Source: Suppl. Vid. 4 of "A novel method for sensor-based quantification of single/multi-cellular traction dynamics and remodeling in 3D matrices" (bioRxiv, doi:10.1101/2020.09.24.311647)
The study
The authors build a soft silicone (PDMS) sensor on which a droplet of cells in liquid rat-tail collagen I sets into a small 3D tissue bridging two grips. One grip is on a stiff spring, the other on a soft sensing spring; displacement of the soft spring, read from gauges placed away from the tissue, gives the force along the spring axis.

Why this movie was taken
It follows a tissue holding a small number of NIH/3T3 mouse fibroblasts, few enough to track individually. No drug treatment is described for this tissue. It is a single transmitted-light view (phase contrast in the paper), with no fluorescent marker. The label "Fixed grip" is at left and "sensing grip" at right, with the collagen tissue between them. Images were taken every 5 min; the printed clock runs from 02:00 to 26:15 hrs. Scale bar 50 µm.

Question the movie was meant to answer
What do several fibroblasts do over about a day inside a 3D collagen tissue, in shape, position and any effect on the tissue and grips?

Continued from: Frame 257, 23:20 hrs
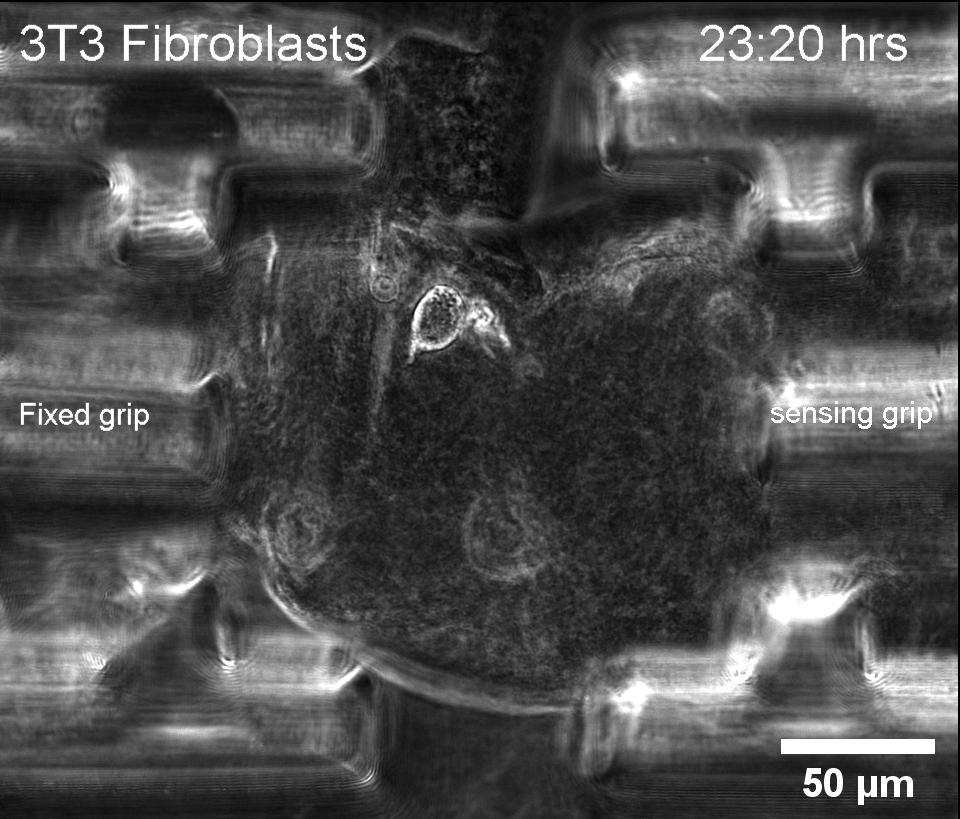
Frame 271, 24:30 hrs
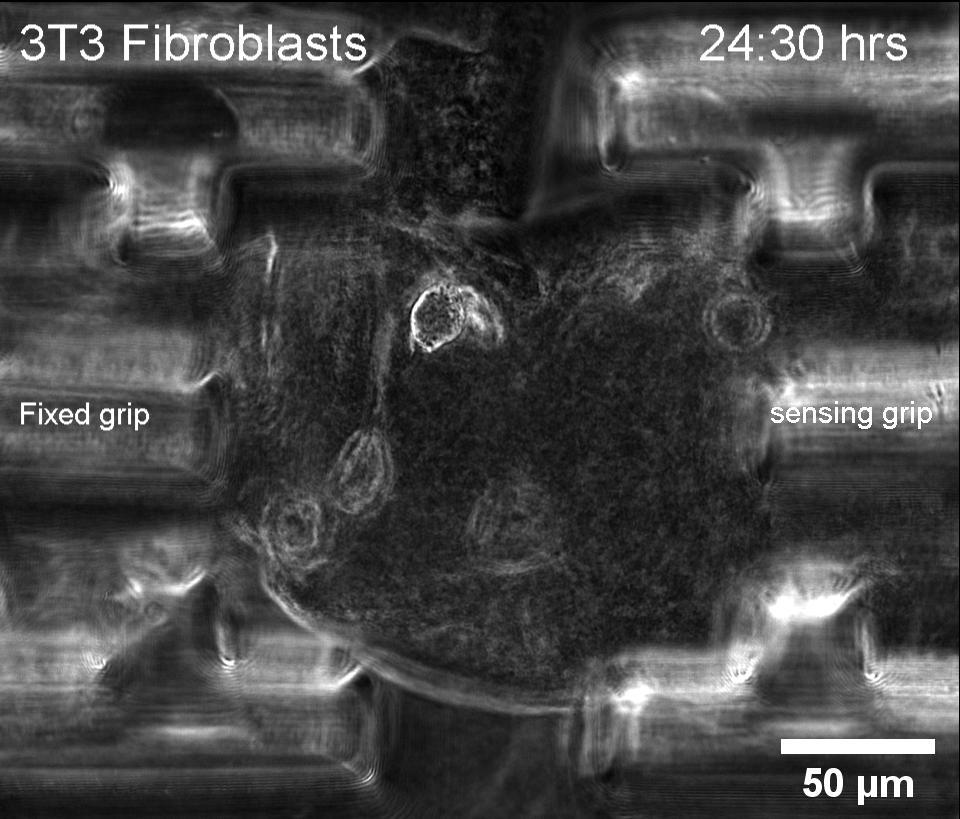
The travelling fibroblast makes its longest directed move yet, across the spring axis toward the fixed-grip end of the lower tissue. It starts as the small ring beside the central cell, at the head of a line about 40 µm long that has lain there since the first hours, so the line is a crease or collagen track rather than the cell's own process. By 23:55 its body is a narrow spindle on that line, which suggests contact guidance; in other 3D collagen, fibre alignment orients protrusions and best predicts motility [PMC4589685]. After a modest advance by 24:05 it covers nearly 40 µm by 24:20, rounds up, then becomes a teardrop with a narrow neck reaching back to the line. Such a fast jump suggests stored tension released at a rear adhesion.

The central cell retracts its point, rounds by 23:55–24:05, then probes again, while its partner folds and re-spreads into a crescent. The fold cell straightens by 23:45, rounds up beside the sensing grip at 23:50, and merges with the grip's edge by 24:10, so it has probably withdrawn onto the grip.

The sensing grip eases outward about 0.4 µm by 24:10, then gives back about 0.2 µm as the travelling cell jumps; the link is tentative.

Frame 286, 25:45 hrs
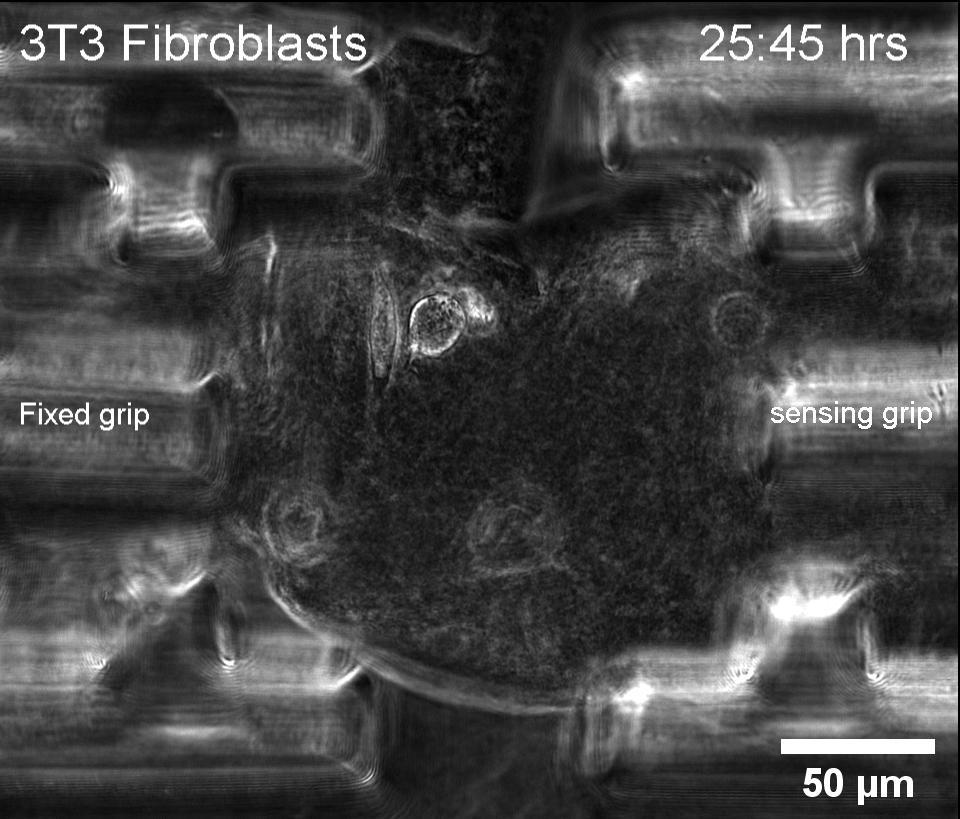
The travelling fibroblast reverses, springing back along the line it had just followed. Until 25:20 its teardrop body stays near the lower fixed-grip cell, with a narrow neck still stretched up into the old line. A small rounded bulge at the body's opposite end, seen at 24:40–25:15, is gone by 25:20, perhaps a bleb or a weakening attachment. Between 25:20 and 25:30 the body jumps nearly 30 µm back beside the central cell, trailing a faint strand, and by 25:45 it lies as a spindle about 40 µm long on the same axis. Probably the neck kept its adhesions and myosin tension hauled the body home once the other end let go. So the neck was not simply a rear to be withdrawn; it became the new front. Reuse of the same line again favours guidance by a matrix track.

The central cell's partner folds in close until 25:10, then spreads out again toward the sensing-grip side. At the upper corner of the sensing grip, thin bright streaks appear from 25:10, perhaps the cell that left the fold re-spreading there.

The sensing grip drifts about 0.6 µm outward and makes no inward step at the jump, as expected of a pull across its axis.

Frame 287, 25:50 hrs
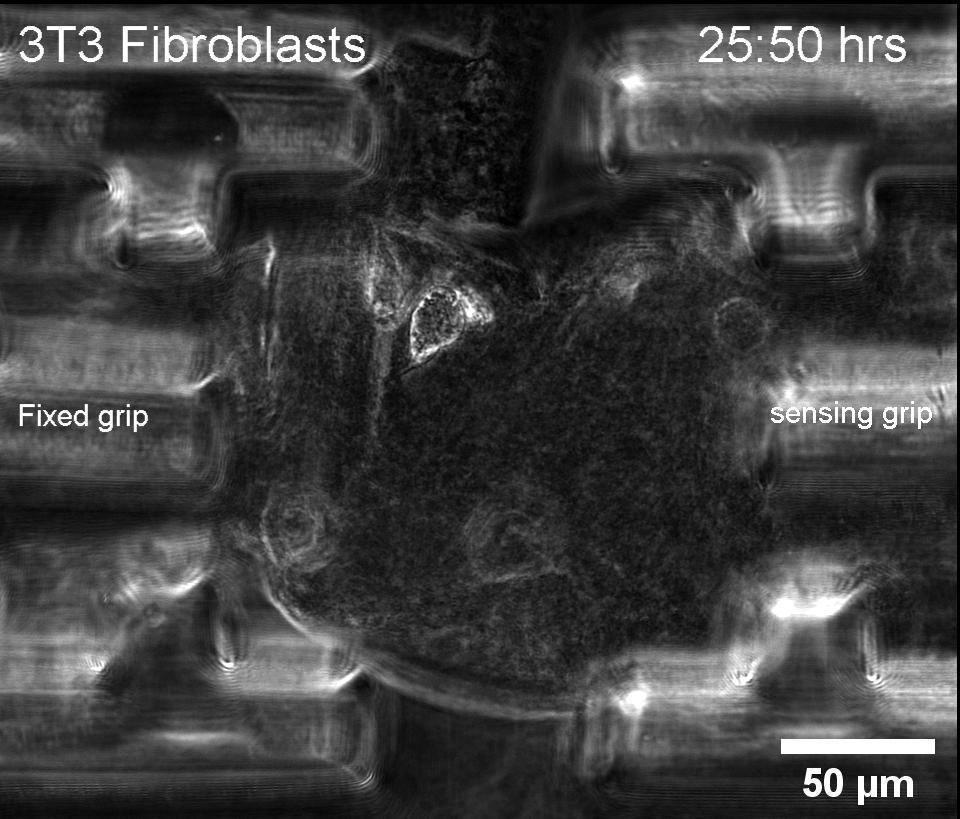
The travelling fibroblast keeps moving in its reversed direction, now toward the folded upper edge of the tissue. Within five minutes the spindle is replaced by a shorter body, its rear margin about 15 µm closer to the fold. Fine streaks fan from the front to the fold, while the old line, about 35 µm of it now uncovered, lies behind the cell. This fits a spread front gripping the collagen near the fold while myosin draws the body forward along the track. It supports my earlier reading that this end became the new front, though the blurred streaks may partly be fold collagen pulled taut or a change in depth.

The central cell changes from round to teardrop, drawing out the small point it already had into a tapered tip directed into the lower tissue, probably a renewed probe. Its partner stays spread. The sensing grip shows no clear shift, consistent with traction mostly across its axis.

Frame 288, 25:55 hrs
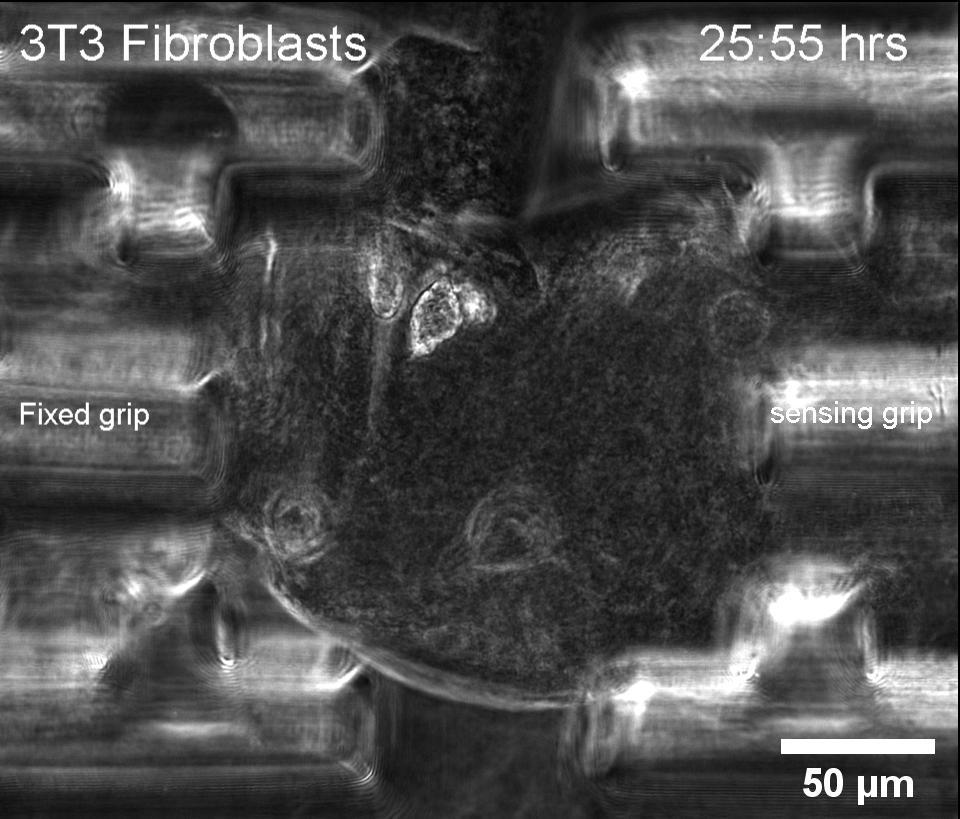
The travelling fibroblast pauses near the fold and gathers itself up. The spread, blurred body of five minutes ago becomes a compact oval about 20 µm long, most of the streaks fanning toward the fold fade, and the rear margin advances only a few micrometres. The front has probably given up some of its grip while cortical myosin rounds the body, although a change in depth could also sharpen the outline. The old line still lies directly behind the rear. Because it predates the cell's arrival, it does not show that the cell is tethered, but it may still offer the rear a track to hold.

The central cell shortens its tapered tip by a few micrometres, so that probe again failed to hold. Its partner rounds into a lobe pressed against it.

The lower tissue edge appears slightly higher, but several structures change focus together, so this is not good evidence of contraction. The sensing grip shows no clear inward shift, and these cells still produce no visible net pull.

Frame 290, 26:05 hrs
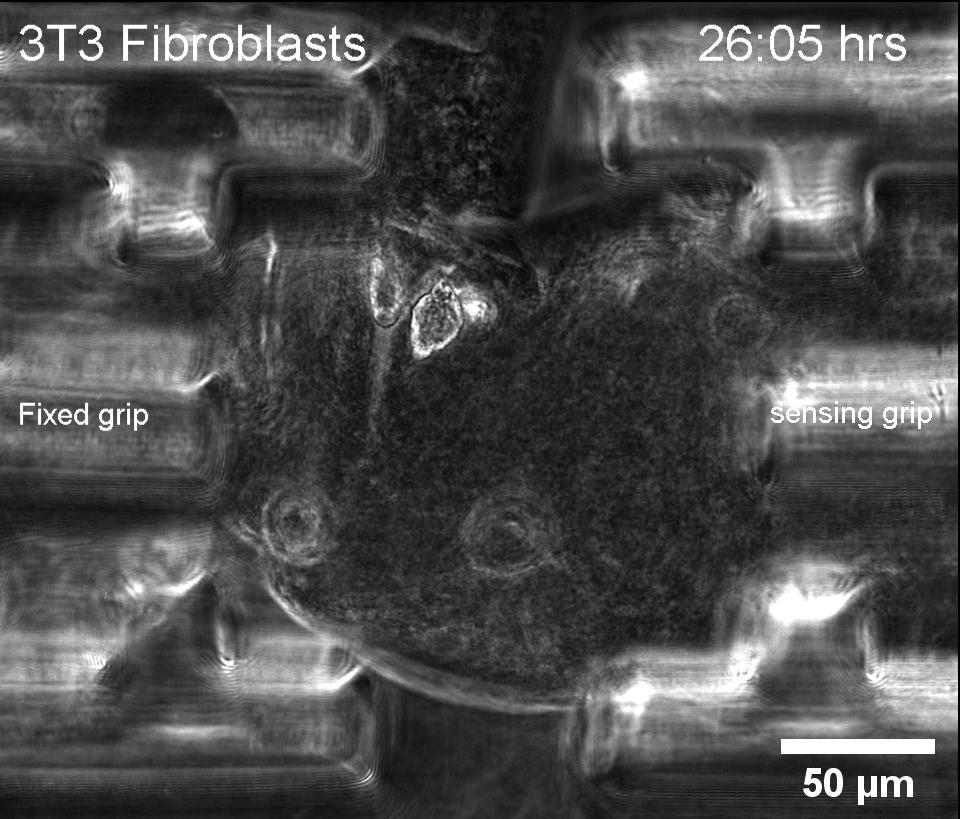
The travelling fibroblast is still paused, and its move toward the fold has stalled. Its rounded rear margin slips about 2–3 µm back toward the old line, mostly by 26:00, while the body narrows and stays roughly 24 µm long. The line keeps its length and position, as a fixed crease or collagen track would. The slip could mean that the front has lost some grip and the body is relaxing back along the track, but it is small enough that tilt or depth could contribute.

The central cell continues to withdraw its tapered tip, which is blunt by 26:05, and a small round knob appears at its opposite end, perhaps a bleb as cortical myosin squeezes the body. Its partner stays tucked against it as a compact lobe. The lower-central cell's outline turns from angular to rounder, though it is too far out of focus to call this retraction.

The sensing grip and lower tissue edge hold still, so no net pull is visible.

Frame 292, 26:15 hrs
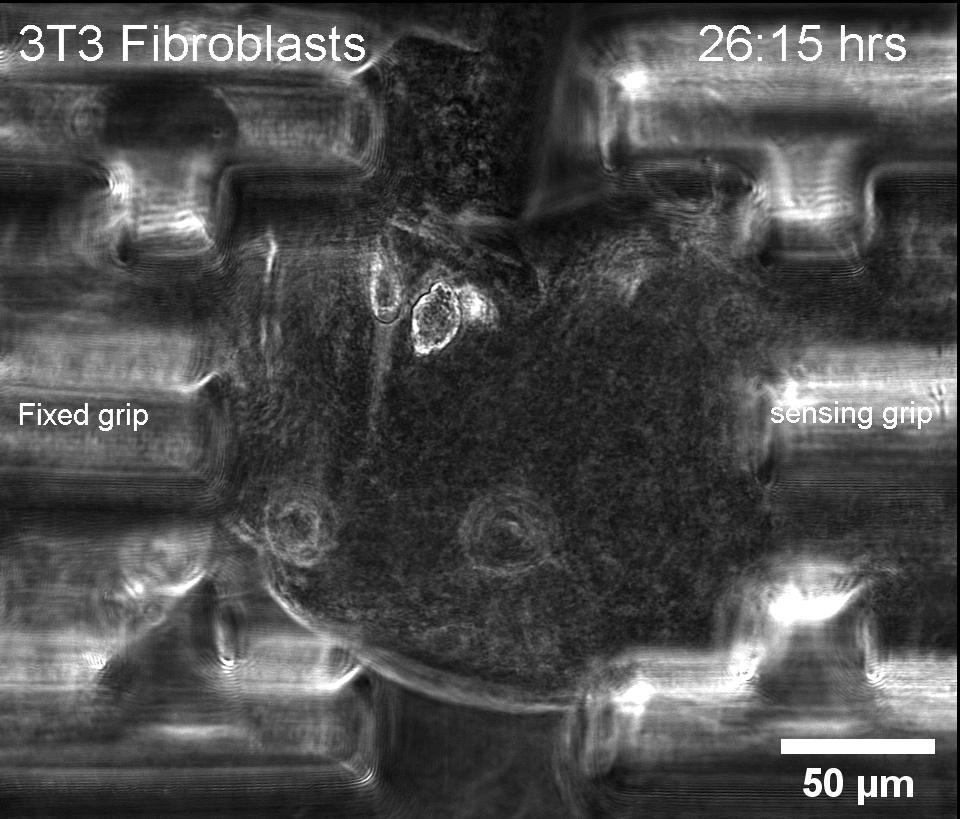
The fibroblasts in focus end the recording in a pause, rounded and contracted rather than settled into a stable elongated shape. The travelling cell stays a narrow oval beside the fold, at the head of the old line. Its rear margin shifts only about 1 µm, too little to call a step, so the stall I described earlier continues.

The central cell draws its blunt tip in slightly and keeps a smaller knob at the opposite end, which fits a bleb being pulled back by cortical myosin. Its partner remains tucked against it. Beside the upper corner of the sensing grip, curved streaks sharpen into a lens-shaped outline at the tissue edge, possibly the cell that left the fold now spreading there, though gel surface or depth could look similar. The ring of the cell just below it fades.

The sensing grip does not visibly move in these ten minutes. Over the day it ended slightly further out, not pulled in. The cells mostly probed, jumped and retracted, often off-axis, and the one clear inward excursion, about 1 µm near 22:30, came while a cell stretched along the spring axis and was only partly held.

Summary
About ten NIH/3T3 fibroblasts sit in collagen between the two grips. In other collagen gels, integrins grip fibrils, actin pushes out protrusions, and myosin II pulls the matrix and cell body. Here nearly all cells stayed round until about 04:25; one small cell reached the lower sensing-grip arm and followed its edge about 20 µm by 05:20. From about 05:00 several put out short knobs and points, and from 07:30 longer processes, which mostly retracted. Between 12:10 and 18:50 the central cells alternated between rounding and elongating. After 19:15 a cell entered the upper tissue, reached the central pair by 21:50, passed it by 23:20, jumped toward the lower fixed-grip cell (24:05–24:20), sprang back (25:20–25:30) and stalled beside the fold by 25:55. At 22:30–22:45 another cell spanned the upper fold toward the sensing grip, which moved inward about 1 µm, then partly recovered.

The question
The movie answers partly. Shape and position are clear: cells changed from round (02:00) to intermittently elongated (09:35, 20:15, 25:45), and a few moved tens of micrometres in steps, yet those in focus ended mostly compact (26:15). There was no lasting contraction: the sensing grip ended about 2 µm further from the fixed grip, most of this in the first hours, and the lower edge bulged 3–4 µm further out, perhaps by gel relaxation or focus drift. The inward excursion by 22:30 suggests transient traction, but force was not measured here. In contrast, one cancer-associated fibroblast in another movie of this study accompanies roughly 10 µm of inward grip movement.

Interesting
1. The grip moved in while the fold cell lay along the spring axis, and the folds near its far end moved the opposite way. Moderately sure it is traction: the deeper collagen moved with the grip, and spring drift has no cell-free control here. Laser cutting that cell, or a myosin inhibitor, would test it.

2. The travelling cell shuttled along a line present from the start, nearly 40 µm in 15 minutes, then nearly 30 µm back in 10. Contact guidance plus release of stored tension could explain this; fibroblasts elsewhere show abrupt tail retractions [PMC10881163]. Fairly sure of the jumps and the line, less of the cause. Reflection imaging of collagen with labelled adhesions would test it.

3. Frequent probing gave little lasting pull. In ocular fibroblasts, "on the spot" protrusion and retraction is linked to early force [PMC2764386], so too few cells, poor alignment or weak adhesion may limit it here. Low confidence; gauge readings matched to each cell's axis would help.

